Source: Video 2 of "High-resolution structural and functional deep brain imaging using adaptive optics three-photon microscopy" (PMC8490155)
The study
The authors build a three-photon microscope (1,300 nm excitation) with adaptive optics and heartbeat (ECG)-gated scanning, and test it deep in the brains of living mice.

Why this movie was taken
It is part of the test of ECG gating, before the adaptive optics work. The mouse is a Thy1-EGFP-M transgenic, in which some neurons are labelled with GFP. It is head-fixed, under isoflurane, and imaged through a glass cranial window over the visual cortex. Left panel: "No gating", continuous scanning. Right panel: "ECG gating", in which the scanners pause around each ECG peak and then resume. Printed depth 701 µm in both. Colour appears to show GFP intensity, from black/blue (low) through green and yellow to white (high); no colour key is given. There are 10 frames, probably consecutive acquisitions of one field. Frame interval and scale are not given.

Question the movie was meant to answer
Does pausing the scan around each heartbeat change the shape of the labelled structures within a frame, or their stability from frame to frame?

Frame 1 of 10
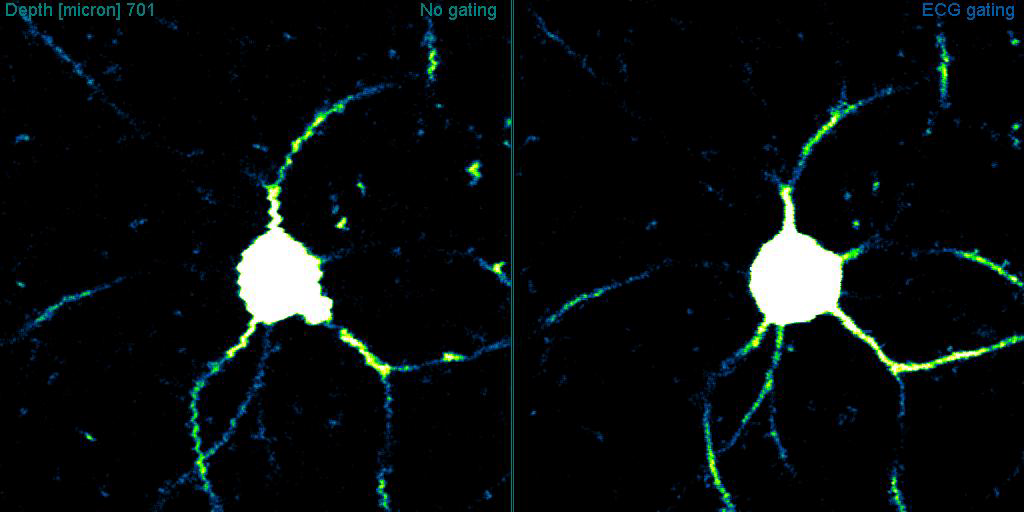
The labelled cell is a cortical neuron, probably a layer 5 pyramidal cell: in Thy1-GFP-M mice a subset of layer 5 and layer 2/3 pyramidal cells is labelled, and layer 5 basal dendrites spread through layer 6 (PMC6329792). At 701 µm it could lie in deep layer 5; layer 6 is not excluded. Its GFP-filled soma gives off several dendrites, which would gather synaptic input. If the plane lies parallel to the pia, these are mostly basal, and the apical dendrite would run toward the surface, out of the section.

GFP reports structure here, not firing. The experiment probes the tissue's mechanics: each heartbeat sends a pressure pulse into the cerebral arteries, which swell and push the soft brain. Mice under isoflurane have heart rates near 466 beats per minute (PMC11004241), so a slow scan can catch one cell at many pulse phases.

Already the ungated neuron has a scalloped soma and a zigzagging proximal dendrite, while the same parts are smooth with gating. The teeth repeat evenly, about six along the soma, and swing it sideways by roughly 4% of its width. That regularity fits cyclic tissue displacement better than real membrane shape. The recordings also differ in ways sideways motion would not explain: without gating the soma has a lower-right bulge, the lower-right dendrite is fainter and more broken, and the inner of the lower-left pair is dimmer. A slightly different focal plane is the likelier reason. One frame cannot yet show stability.

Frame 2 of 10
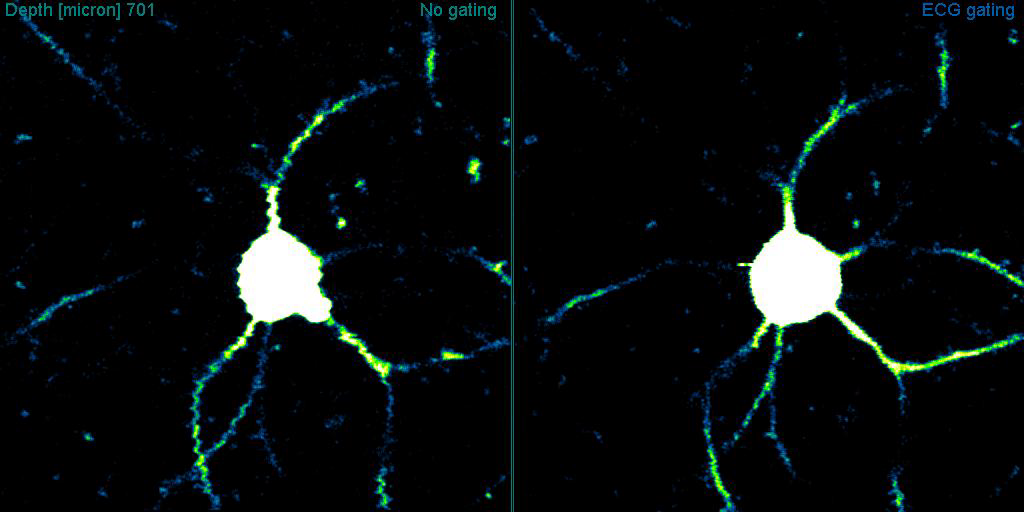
The neuron itself keeps its form, with the same soma and dendrite branches in place, while the brain around it keeps pulsing. Without gating, the soma edge and proximal dendrite are still scalloped at the same spacing, but the teeth have moved along the membrane by about a tenth of that spacing. Real bumps would stay put, so this supports cyclic tissue displacement, with each scan probably starting at a different point in the cardiac cycle.

With gating, the soma and thick dendrites again have nearly the same smooth outline. There are two exceptions: a thin spur on the soma's left side, only a line or so thick, and a blunt step where the outer lower-left dendrite tapered a frame ago. The spur is too narrow and abrupt for a new neurite, and both are probably residual motion or scan pause/resume errors.

The ungated soma keeps its lower-right bulge, and the dendrite there stays faint in both frames. That consistency favours a slightly different focal plane over pulsatile depth motion.

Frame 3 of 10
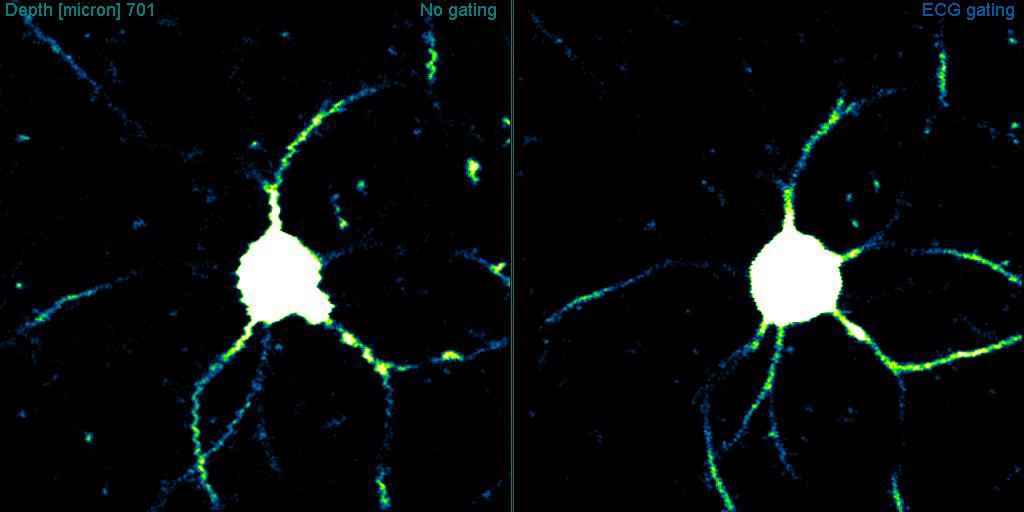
The neuron holds its architecture while the tissue keeps moving around it. Without gating, the soma's teeth have shifted by about a quarter of their spacing and its lower-right bulge is more angular, so motion sets part of that outline.

With gating, the soma's side spur has vanished and the outer lower-left dendrite tapers again, as it did in the first frame. Both were single-scan errors rather than changes in the neuron. The lower-right dendrite behaves differently: it now narrows beside the soma and looks swollen just beyond. Over the three frames this stretch has brightened while the shaft farther out has dimmed by more than a third. Opposite, stepwise changes along one dendrite fit the focal plane moving slowly through it better than a brief jolt; the apparent swelling is where the GFP signal reaches the top of the display scale. Real dendritic beading is known from injury or ischaemia, but one swelling while other branches keep their form argues against that.

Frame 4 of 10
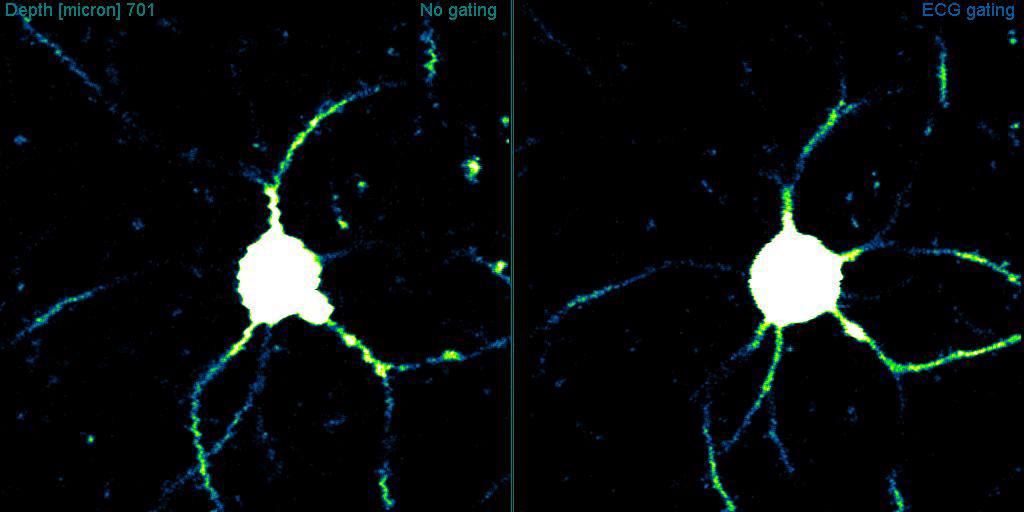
The neuron's branching plan is unchanged, but with gating the plane through it still appears to be moving slowly in depth. The swollen stretch of the lower-right dendrite has brightened further while the shaft beyond it is dimmer again, and the curving outer part of the upper dendrite has faded to less than half its first-frame signal. By contrast, the thin side branch of the dendrite leaving the soma's right side can now be followed farther. It had been strengthening over the previous frames, so it more likely entered the plane than grew within one interval. Gains and losses on different branches fit a depth change better than bleaching, which should only dim them, though a real local thickening of the lower-right dendrite remains possible. Such drift could come from the tissue or the mount, and pausing at heartbeats would not correct it.

Without gating, the soma's teeth have moved again, and a notch now sets off its lower-right bulge, as expected if pulsation continues to displace the brain during the scan. With gating, fine roughness on the soma's right edge shows that some residual motion or scan jitter remains.

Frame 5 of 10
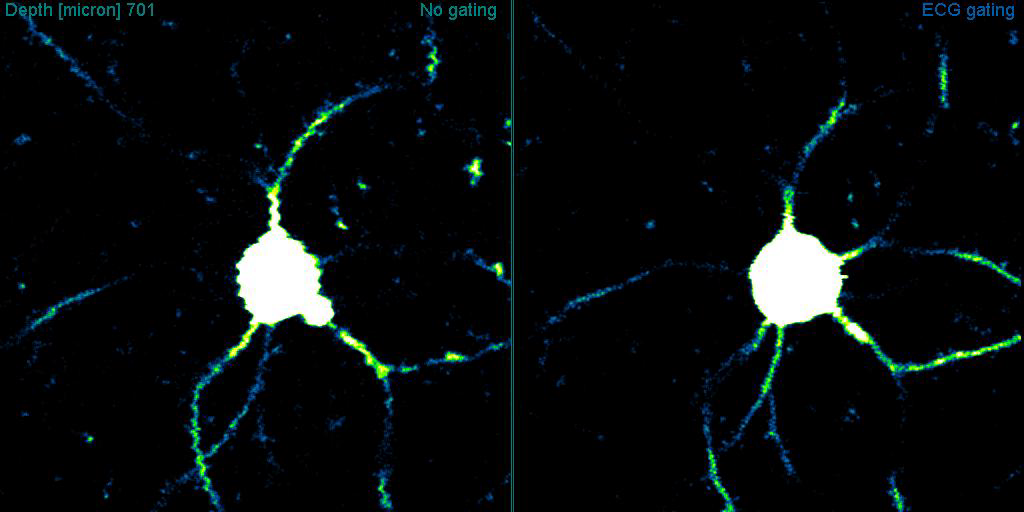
The neuron keeps the same soma and branches, while the tissue around it still moves with each pulse when scanning is not gated. Without gating, the soma's teeth have shifted again, and the lower-right bulge is rounder but still set off by a notch. The bulge therefore probably has a real core, such as a dendrite base, whose outline motion reshapes. The dendrite beyond it looked beaded a frame ago and is now more continuous, so those beads were largely motion or noise rather than varicosities, which would not be expected to merge and vanish so quickly.

With gating, the swelling on the lower-right dendrite persists for a third frame and looks somewhat longer, consistent with a lasting focal shift or a real thickening. Fine serrations now cross the upper dendrite's base, and a thin spur marks the soma's right edge. Like the earlier left-side spur, these look like brief residual motion or scan-restart error, so gating reduces the distortion without abolishing it.

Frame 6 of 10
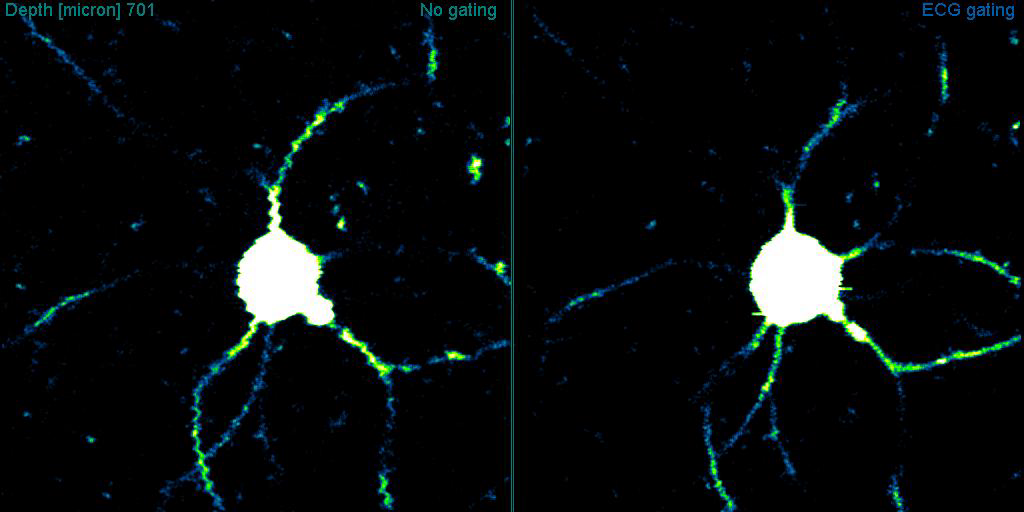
The neuron keeps its branching plan, but with gating the base of its lower-right dendrite now merges with the soma as a broad shoulder, where a narrow neck stood a frame ago; the swelling just beyond persists. A dendrite base would not be expected to widen this much in one interval without other branches changing, so a slightly different depth through it is more likely, as if the slowly moving plane has reached it. The shoulder resembles the ungated bulge, which strengthens the case that the bulge has a real core.

The soma has two thin spurs. The one on its right edge lies on a different scan line from the spur a frame ago, which has gone, so it is a new error rather than a growing neurite. The other, at the lower left, lies level with the shoulder, so brief residual motion or a scan restart may have touched those lines. The serrations on the upper dendrite's base have also gone.

Without gating, the bulge remains and the teeth have moved only about a tenth of their spacing, so this scan probably met the heartbeat at nearly the same phase as the last.

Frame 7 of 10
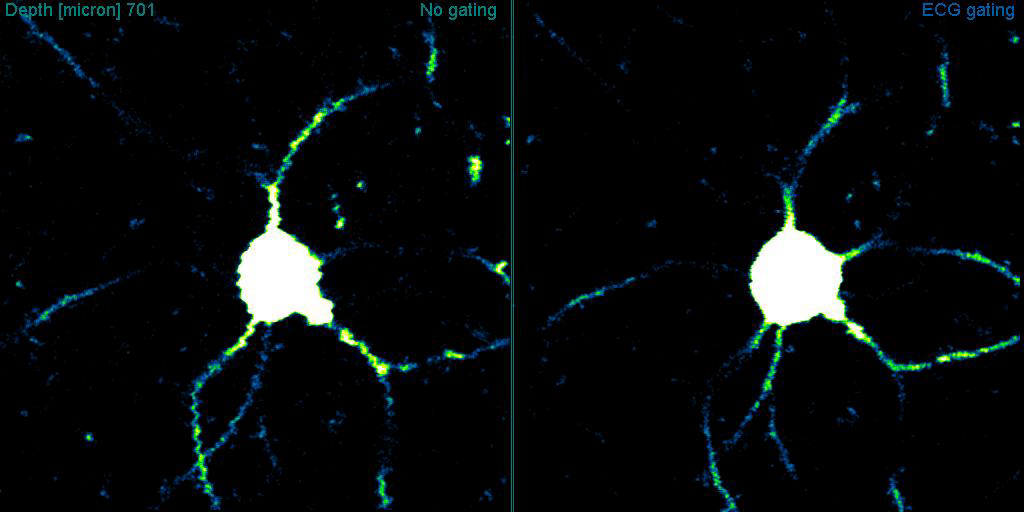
The neuron keeps its branching plan, and with gating the broad shoulder at the base of its lower-right dendrite persists although both soma spurs have gone. The spurs and shoulder therefore probably have different causes: single-scan errors on one hand, and on the other a real dendrite base cut at a slightly different depth, which also matches the ungated bulge. The swelling just beyond has dimmed, become ragged and tapers into the shaft, which weakens the case for a fixed local thickening.

Farther out, past its bend, the same dendrite now shows a break in a shaft that had been continuous. The shaft on the far side keeps its brightness and position, so the dendrite probably dips out of the plane there rather than fragmenting; without gating it is also weak at a similar place.

The dendrite leaving the soma's right side is still separated from its outer segment by a faint stretch, which a faint arc also spans without gating. They are probably one dendrite skimming the focal plane.

Without gating, the soma's teeth have moved again, as expected if each scan still samples the pulsing brain at different phases.

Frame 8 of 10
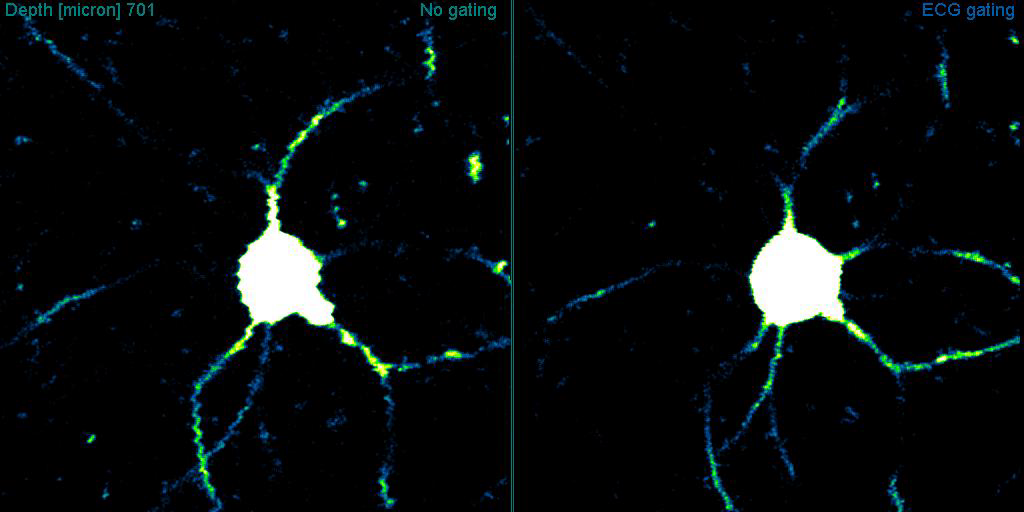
The neuron's form holds over this interval, and what varies is again how the plane cuts it. With gating, the lower-right dendrite's shoulder persists for a third frame while the swelling beyond it slims into a smoother shaft, and the break past its bend has partly filled. A stable dendrite base fits the shoulder, whereas depth, residual motion or photon noise probably shaped the swelling; progressive injury beading is not supported. The upper dendrite's base has dimmed gradually to under two-thirds of its first-frame signal, yet the segment beyond remains, so it is probably leaving focus rather than retracting.

The two recordings also differ consistently in which dendrites are bright. Of the lower-left pair, the inner one has been about twice as bright with gating as without since the first frame, while the outer one dominates without gating. Pulsation alone would not readily produce such a lasting difference, so a small depth offset between the recordings is likely.

Without gating, the soma's teeth have shifted again, consistent with continued pulsation; with gating, only finer edge roughness remains.

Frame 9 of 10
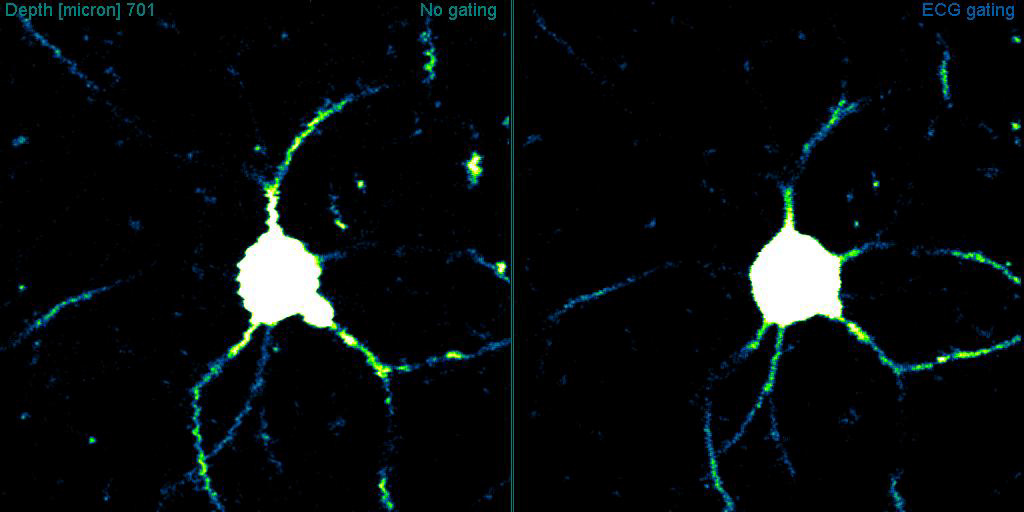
The neuron shows no structural change beyond the variation between earlier frames. Its soma and main dendrites persist while, without gating, the teeth make their largest shift so far, over a third of their spacing, so pulsation probably continues to displace the tissue during each scan. The ungated bulge has lost its angular step and is now a rounded lobe, which further supports a real dendrite base that motion reshapes.

With gating, the shoulder persists for a fourth frame. The lower-right dendrite just beyond it is dimmer, and the break past its bend is still narrow but visible. Both fit small depth changes or photon noise better than loss of neurite.

Without gating, a fleck beside the upper dendrite has roughly doubled in brightness since the first frame, and a very faint signal now appears at the matching site with gating. The plane is therefore probably creeping in depth in both recordings. The side branch of the inner lower-left dendrite, clear with gating, is also present as a faint fragment without gating, here and in earlier frames, so the recordings probably sample the same dendrites at slightly different depths.

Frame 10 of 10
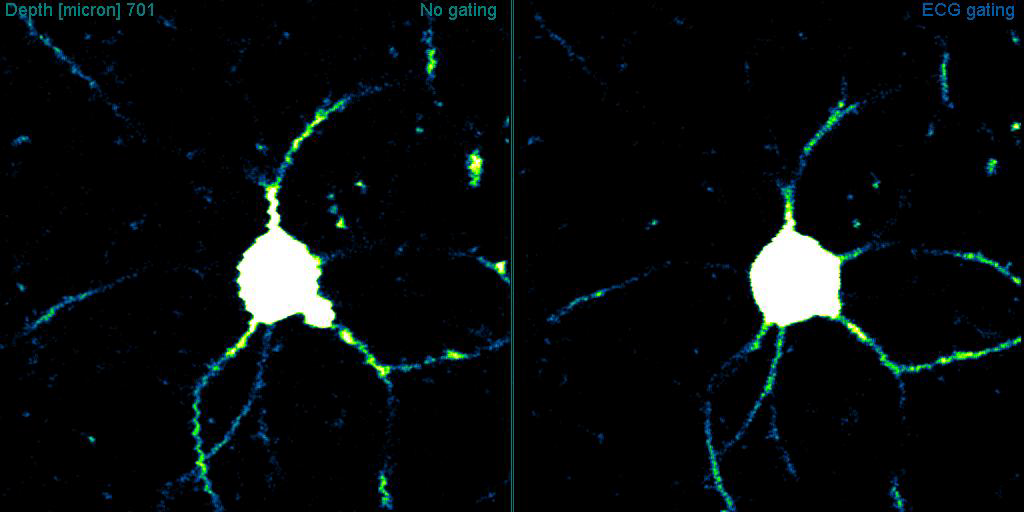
The neuron ends the series with the same soma and branching plan, so no growth or retraction is evident over these ten frames. With gating, a bright fleck beside the upper dendrite now shows where only a faint trace stood a frame ago and where one has been prominent, and strengthening, without gating. That fits one object entering focus as the plane drifts, although the lower-left dendrites keep their difference between recordings. The shoulder remains, and the upper dendrite's base is still dimmer than at the start.

A short protrusion on the outer right-hand dendrite, which looked detached a frame ago, is joined to the shaft again. With gating, it has stood at this same spot in all ten frames, so it is probably a dendritic spine whose thin neck is near the limit of detection.

Without gating, the soma's teeth have shifted again and the bulge is angular once more, so pulsation probably still reshapes its outline. Across the series, gating gives a smoother, more repeatable soma and thick dendrites, consistent with heartbeat-driven motion causing most of the scalloping; fainter dendrites still change, mostly with slow depth drift.

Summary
The labelled cell is a cortical neuron, probably a layer 5 pyramidal cell, whose soma gives off several dendrites that would collect synaptic input. Its GFP reports structure, not activity. The neuron lies in soft tissue that each arterial pulse is expected to push, so a slow scan can record one still cell at many pulse phases. Times can only be given as frames.

From frame 1 to 10 the soma and branching plan persist, with no clear growth, retraction or progressive beading. Without gating, every frame carries evenly spaced teeth, about 36 per frame, that swing the cell sideways by about 4% of the soma's width. The teeth move along the membrane by roughly a tenth to two-fifths of their spacing from frame to frame, as cyclic displacement predicts and fixed bumps would not.

With gating these teeth are almost gone, but the view changes slowly. Total displayed signal falls about 14%, many branches dim, the lower-right dendrite looks swollen from frame 3, a shoulder joins it to the soma from frame 6, its outer shaft breaks at frame 7, and a fleck enters faintly at frame 9 and clearly at frame 10. Because some structures brighten as others dim, drift in depth probably explains most of this, with bleaching, residual motion or noise adding to it.

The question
The movie answers partly. For shape within a frame, the answer is clear for this cell: gating reduces the regular sideways swing several-fold, and the soma and proximal dendrites become largely smooth, as in frames 1, 3 and 10. Brief spurs (frames 2, 5 and 6) and fine serrations (frame 5) remain.

For stability, successive frames resemble each other more with gating, because the shifting teeth are removed. Gating does not hold depth: the lower-right dendrite and its junction with the soma still change between frames 1, 3, 6 and 10. The heartbeat is the likely cause of the scalloping. If each tooth is one beat at about 466 beats per minute, a published rate under isoflurane (PMC11004241), an ungated frame took about 5 s. But no ECG trace, frame interval or scale is shown, and the recordings probably differ slightly in depth.

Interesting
First, both recordings drift. The fleck doubles in brightness without gating and appears late with gating, and the gated shoulder comes to resemble the ungated bulge. The match is only partial, since the lower-left dendrites stay different. I am moderately confident of a depth change, but not of its cause, which could be tissue or mount. Repeated short z-stacks would test it.

Second, soma edges and dendrites lying on the same scan lines shift together, so the pulse carries this patch of cortex largely as one block; strain over larger distances or near vessels is untested. A slower sway, spread over roughly 50 to 130 lines, also moves both sides together without gating. Breathing is a possible source, since it is several times slower than the heart. Logging ECG and breathing for every scan line would separate them.

Third, a short protrusion stands at one spot on the outer right-hand dendrite in all ten gated frames. It is probably a spine, which matters for studying synapse turnover. Averaged gated z-stacks, repeated over days, would show whether it has a neck and persists.

